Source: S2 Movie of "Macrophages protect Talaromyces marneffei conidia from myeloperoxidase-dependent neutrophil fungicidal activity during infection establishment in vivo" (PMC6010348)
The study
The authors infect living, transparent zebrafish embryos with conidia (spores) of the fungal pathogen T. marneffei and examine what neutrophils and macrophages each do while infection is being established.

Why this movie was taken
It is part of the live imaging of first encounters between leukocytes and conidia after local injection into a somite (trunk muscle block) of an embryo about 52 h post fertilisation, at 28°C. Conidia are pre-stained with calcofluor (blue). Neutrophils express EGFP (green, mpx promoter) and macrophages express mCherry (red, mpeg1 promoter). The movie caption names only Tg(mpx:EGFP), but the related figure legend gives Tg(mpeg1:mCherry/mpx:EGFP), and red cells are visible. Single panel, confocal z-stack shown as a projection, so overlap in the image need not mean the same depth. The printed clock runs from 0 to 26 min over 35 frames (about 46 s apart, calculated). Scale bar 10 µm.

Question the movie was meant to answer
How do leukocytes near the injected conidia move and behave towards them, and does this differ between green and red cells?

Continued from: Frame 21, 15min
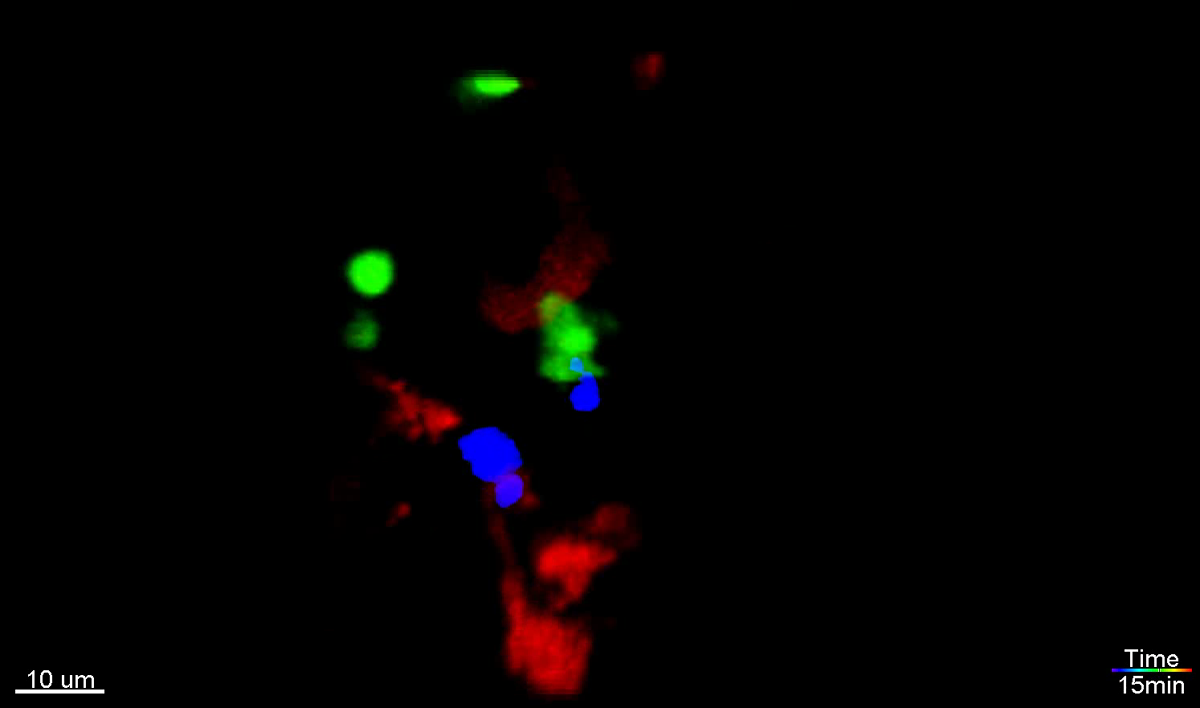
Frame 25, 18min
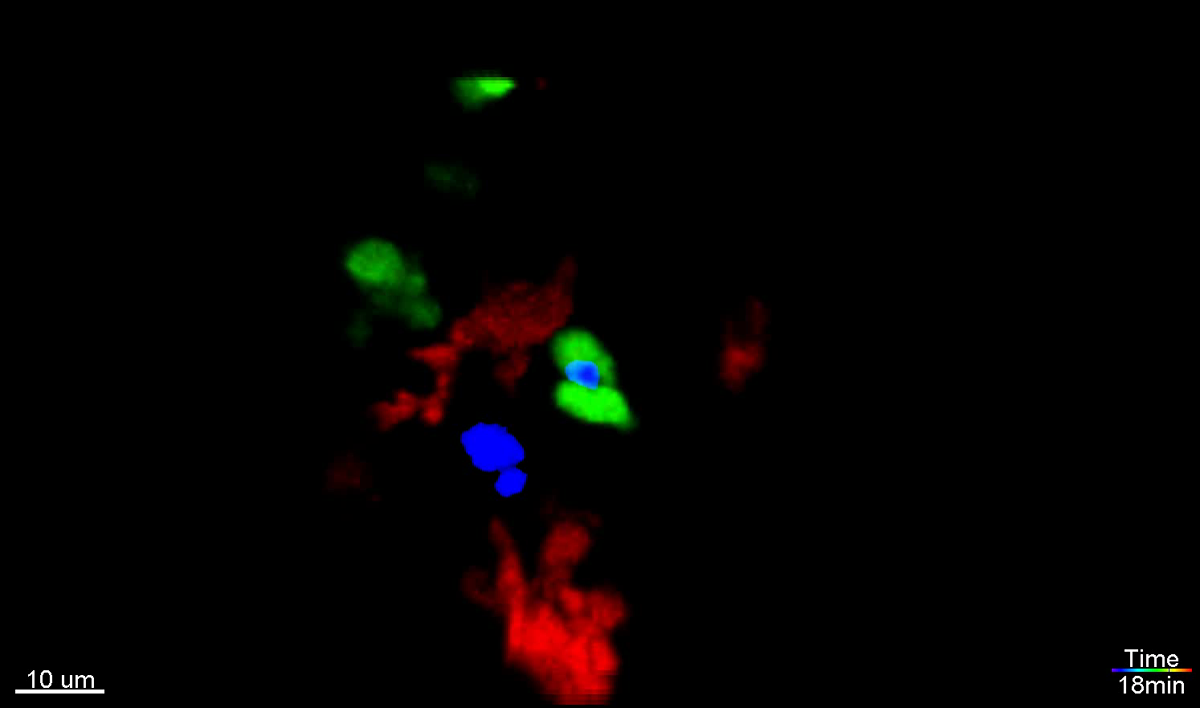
The neutrophil now appears to be engulfing the single conidium, the strongest sign of uptake so far. Its EGFP first spreads over both the main spore and its small fragment. The fragment, which until now kept 3-4 µm from the spore's centre, is drawn in, swings to the spore's side, and by 18 min the two share one outline about 3.5 µm across. The neighbouring clump keeps its two parts in the same arrangement. Such rearrangement under the EGFP is hard to explain as overlap in depth and suggests that the neutrophil grips and turns its target, probably by wall receptors and actin-driven membrane closure. The pair has moved only about 1 µm relative to the clump, so it is not yet being carried. By 18 min calcofluor sits at the waist between two lobes with less EGFP over it, fitting a phagosome that excludes cytoplasm, or a spore still clasped in a fold. The "renewed sampling" therefore probably led to capture.

The lower macrophage holds its clump contact briefly, then retracts to about 2-3 µm away without the conidium, weakening the phagocytic-cup reading. The left macrophage also touches the edge of the clump's larger part at 16 min, then retreats, and its arm meets the original macrophage in projection. The neutrophil bodies at left become a stretched form, favouring one lobed cell.

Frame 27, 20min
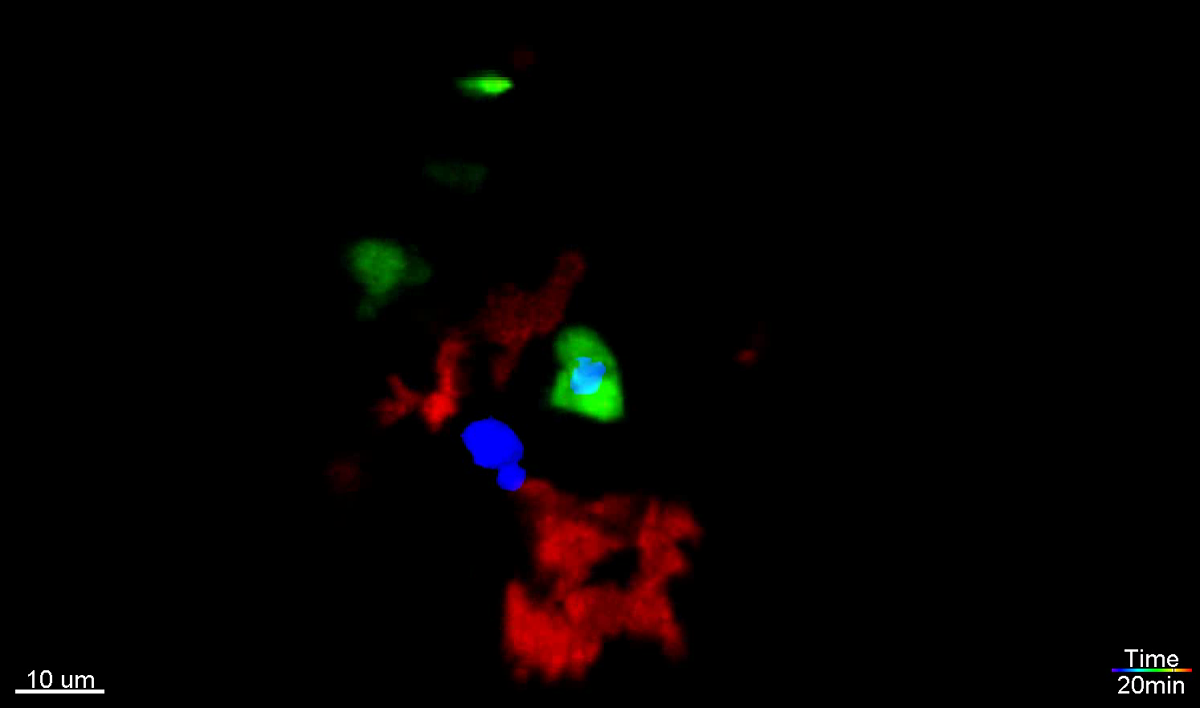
The neutrophil keeps hold of its captured spore and draws in around it, which strengthens the uptake reading. Its waist fills in, the tapered tail retracts by 1-2 µm, and EGFP now borders the calcofluor on all sides as well as overlapping it more strongly. This fits cytoplasm closing above and below the spore, probably as actin-driven membrane completes a phagosome, though a sealed compartment cannot be shown in projection. The cell stays in place, as if handling the spore has replaced crawling.

The lower macrophage returns to the same small conidium. Its blunt arm first overlaps that spore's near edge, then by 20 min merely abuts it, so this is again touch without uptake. Meanwhile its mCherry-filled body spreads about 8 µm sideways into arms around a gap. The repeated return suggests a local cue, but the macrophage has not secured the spore. The left macrophage separates from the original one, so their apparent meeting was brief contact or overlap; neither reaches the clump.

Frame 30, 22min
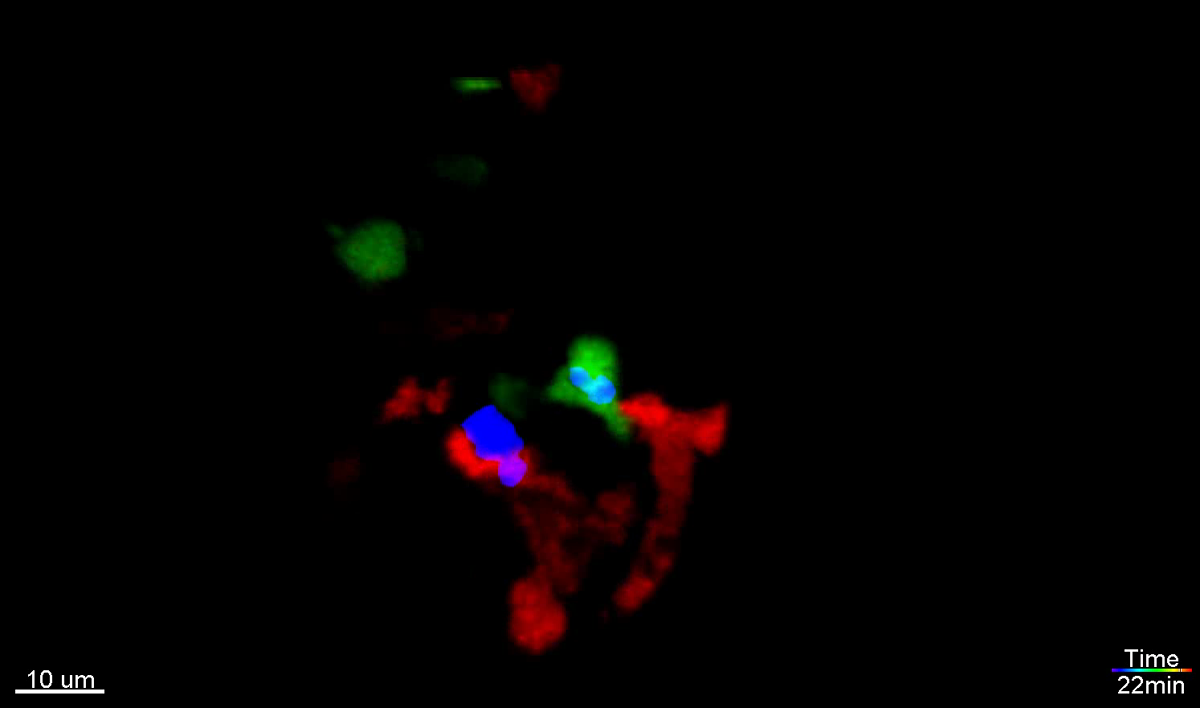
The lower macrophage has moved from touching the clump to a sustained grip, its strongest engagement so far. Within one interval it pushes an arm across the smaller conidium and beneath the larger part, and the arm stays, thickening into a bright curved rim. mCherry overlaps the small conidium and the larger part's lower edge, as expected if receptor-triggered actin is spreading membrane over the wall. The upper side of the large part remains free, so this is at most a partial phagocytic cup, and depth overlap is still possible.

The macrophage's apparent spread at 20 min now looks like two overlapping cells: a long right-hand portion lengthens upward, forms a forked front and separates in projection, although a thin, unseen bridge could remain. Its front meets the captor neutrophil's newly extended tail and comes within 1 µm of the captured spore, with no transfer visible.

That neutrophil retains both calcofluor bodies, which separate again side by side. They shift about 2 µm relative to the clump, in step with the cell, the first sign that the fungus travels with it. The larger one reaches the cell's edge, so complete enclosure remains unproven. Faint EGFP appears beside the clump, joined to the neutrophil by a still fainter bridge, so it is probably a lobe of that cell near the limit of the imaged depth, though another neutrophil is possible. The original macrophage fades from the imaged depth.

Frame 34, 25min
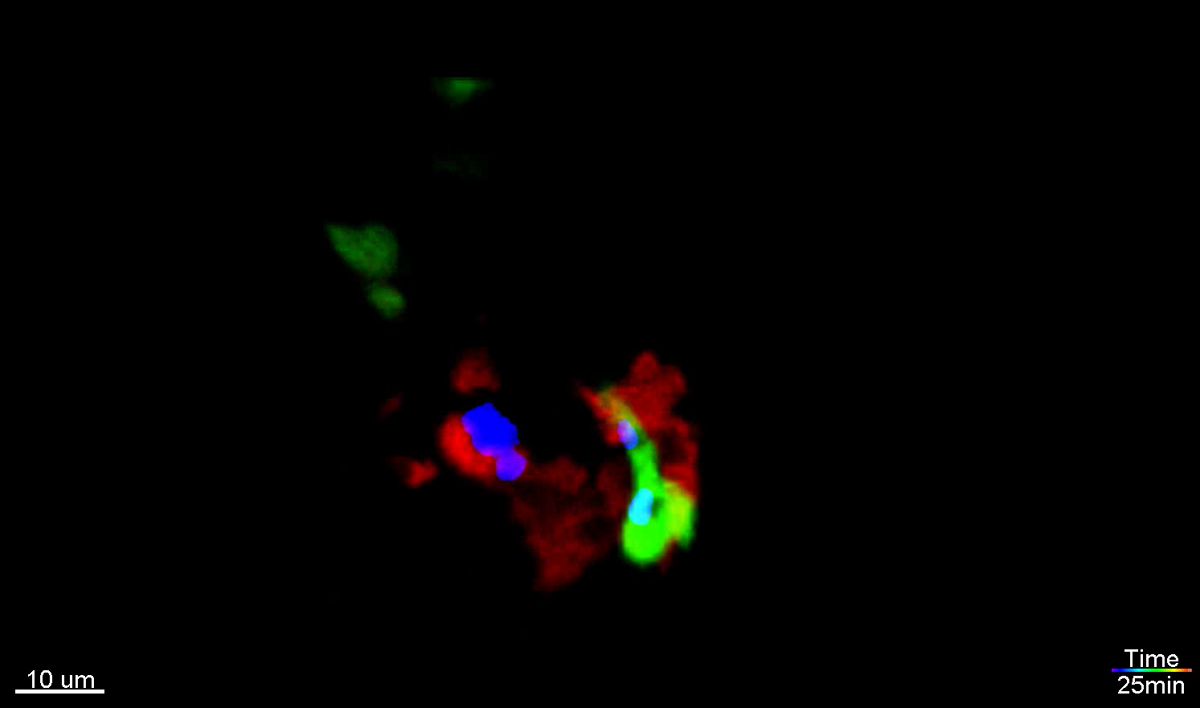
The neutrophil now carries its fungal cargo, the clearest evidence yet for uptake by this cell. At 23 min the smaller calcofluor body sits in a round gap in the EGFP with cytoplasm around it, as a phagosome would. The cell retracts its narrow process, then extends it again into a forked strand, while the larger body sits at the neck, partly outside the EGFP and overlapped by the right-hand macrophage. Within one interval the round cell body disappears and the two bodies, told apart by size, travel about 11 and 7 µm, ending one in the new cell body and one in the trailing part. What I called its tail therefore became its leading end. Probably the front anchored and rear actomyosin contraction squeezed cytoplasm and spores through a tight gap. EGFP nearly doubles meanwhile, so emptying of the visible body is not the whole story: more of the cell probably entered the imaged depth, or a second neutrophil joined. The right-hand macrophage overlaps the strand and trailing spore. Neutrophils can pass T. marneffei conidia to macrophages through such drawn-out contacts (PMC6746390), but no transfer is evident.

The other macrophage holds its rim under the clump and pulls its far end in about 7 µm, yet the clump stays put and its upper side bare: sustained grip, incomplete uptake. The faint EGFP reaches the clump's edge at 23 min, then vanishes as the neutrophil regains its outline, so it was probably that cell's own lobe.

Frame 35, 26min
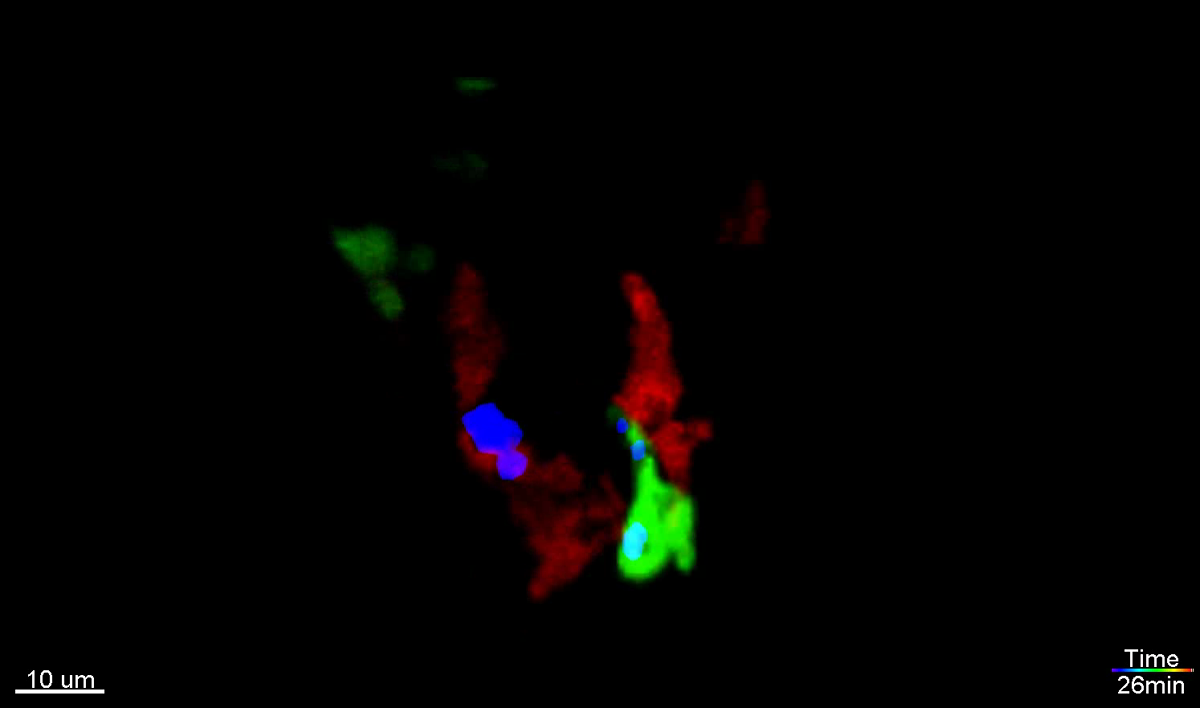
The neutrophil keeps carrying its cargo, and the larger fungal body now travels within the cell. That body moves about 4 µm while the leading edge advances only about 2 µm, so it sits deeper in the bright cell body, ringed by EGFP. This is the best support yet for internalisation, probably in a phagosome swept forward by cytoplasmic flow. The trailing calcofluor separates into two small bodies about 3 µm apart along the thinning tail. The fragment beside this spore already showed briefly as two specks several times before capture, so these are more likely two particles drawn apart than one freshly broken. The outer one, barely covered by EGFP, may be being left behind.

The right-hand macrophage stretches about 9 µm the opposite way, and its mCherry no longer overlaps the trailing fungus, arguing against transfer. At the clump the bright mCherry rim thins and dims, so the "sustained grip" is loosening, although another process lengthens above and now abuts the clump. By the end, a neutrophil has probably taken up a spore, while macrophages have repeatedly touched the clump without removing it.

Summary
Neutrophils and macrophages probably found these conidia through local cues, touched them with actin-driven protrusions and sometimes gripped them. At 0 min one macrophage lay near the spores without touching them. Neutrophils appeared by 3 and 7 min. One crossed the clump by 10 min, left it, touched the single conidium at about 12 min and released it by 15 min. It then returned, covered spore and fragment at 16 min, turned them by 18 min, and by 20 min EGFP surrounded the calcofluor. By 25-26 min it carried fungal material away, leaving the clump behind.

Other macrophages gathered from about 10 min. One touched the clump at 15 min, withdrew by 18 min, touched again at 19 min and gripped it from 21 min, with partial overlap remaining at 26 min. Another pressed against the upper spore at 13 min, just before that spore was lost from view.

The fungal deposits drift slowly upward together, about 7 µm overall for the clump. Drift brought the upper spore to the volume's edge, but the spore also shifted sideways as the macrophage met it, so a push or uptake is possible. The captured spore moved only about 1 µm relative to the clump by 18 min, about 2 µm with the cell by 22 min, and its later carriage ran against the drift, which is strong evidence for neutrophil capture.

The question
Partly. Both leukocyte types approach, touch, withdraw and return, but they differ here. The lower neutrophil crawls as a compact, lobed body, crosses the clump (10 min), releases the single conidium (15 min), encloses it in projection (20 min) and transports it (25-26 min). Macrophages mostly extend and retract competing arms (10-20 min), then one holds the clump's lower side (21-26 min) without removing it. So this movie shows probable neutrophil uptake and incomplete macrophage engagement. It cannot establish a general difference or true chemotaxis: few cells are followed, some enter or leave the volume, their targets differ, and projection cannot prove enclosure. In the companion S1 movie, macrophages do pick up and carry single conidia, so their failure here is not a fixed property of the cell type. In other T. marneffei infections of zebrafish, neutrophils moved faster and headed for the conidia earlier than macrophages (PMC6746390).

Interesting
1. The neutrophil touched and released the conidium before capturing it. Receptor engagement may need to build up, or the first pass may have been at another depth. I am moderately sure of the return, less of the mechanism. Test: faster 3D imaging with an actin or phagosome-membrane reporter, with and without β-glucan blocking.

2. The clump was contacted by both cell types but never removed, while the single conidium was captured. Target size or anchorage in tissue may limit uptake; cell type is confounded with target. Confidence is low. Test: inject sorted single and clumped conidia, or beads of matched sizes, and score uptake per contact.

3. A macrophage front met the loaded neutrophil at 22 min and overlapped its cargo at 25 min, then moved off without it. Neutrophils can hand T. marneffei conidia to macrophages through drawn-out contacts in the first 2 h (PMC6746390), so this could be a failed or unfinished transfer, or mere crossing at another depth. I am fairly sure that no transfer is visible, unsure of the contact. The two small bodies left in the tail at 26 min were probably separate before capture. Test: membrane reporters for both cells, followed for longer in 3D.

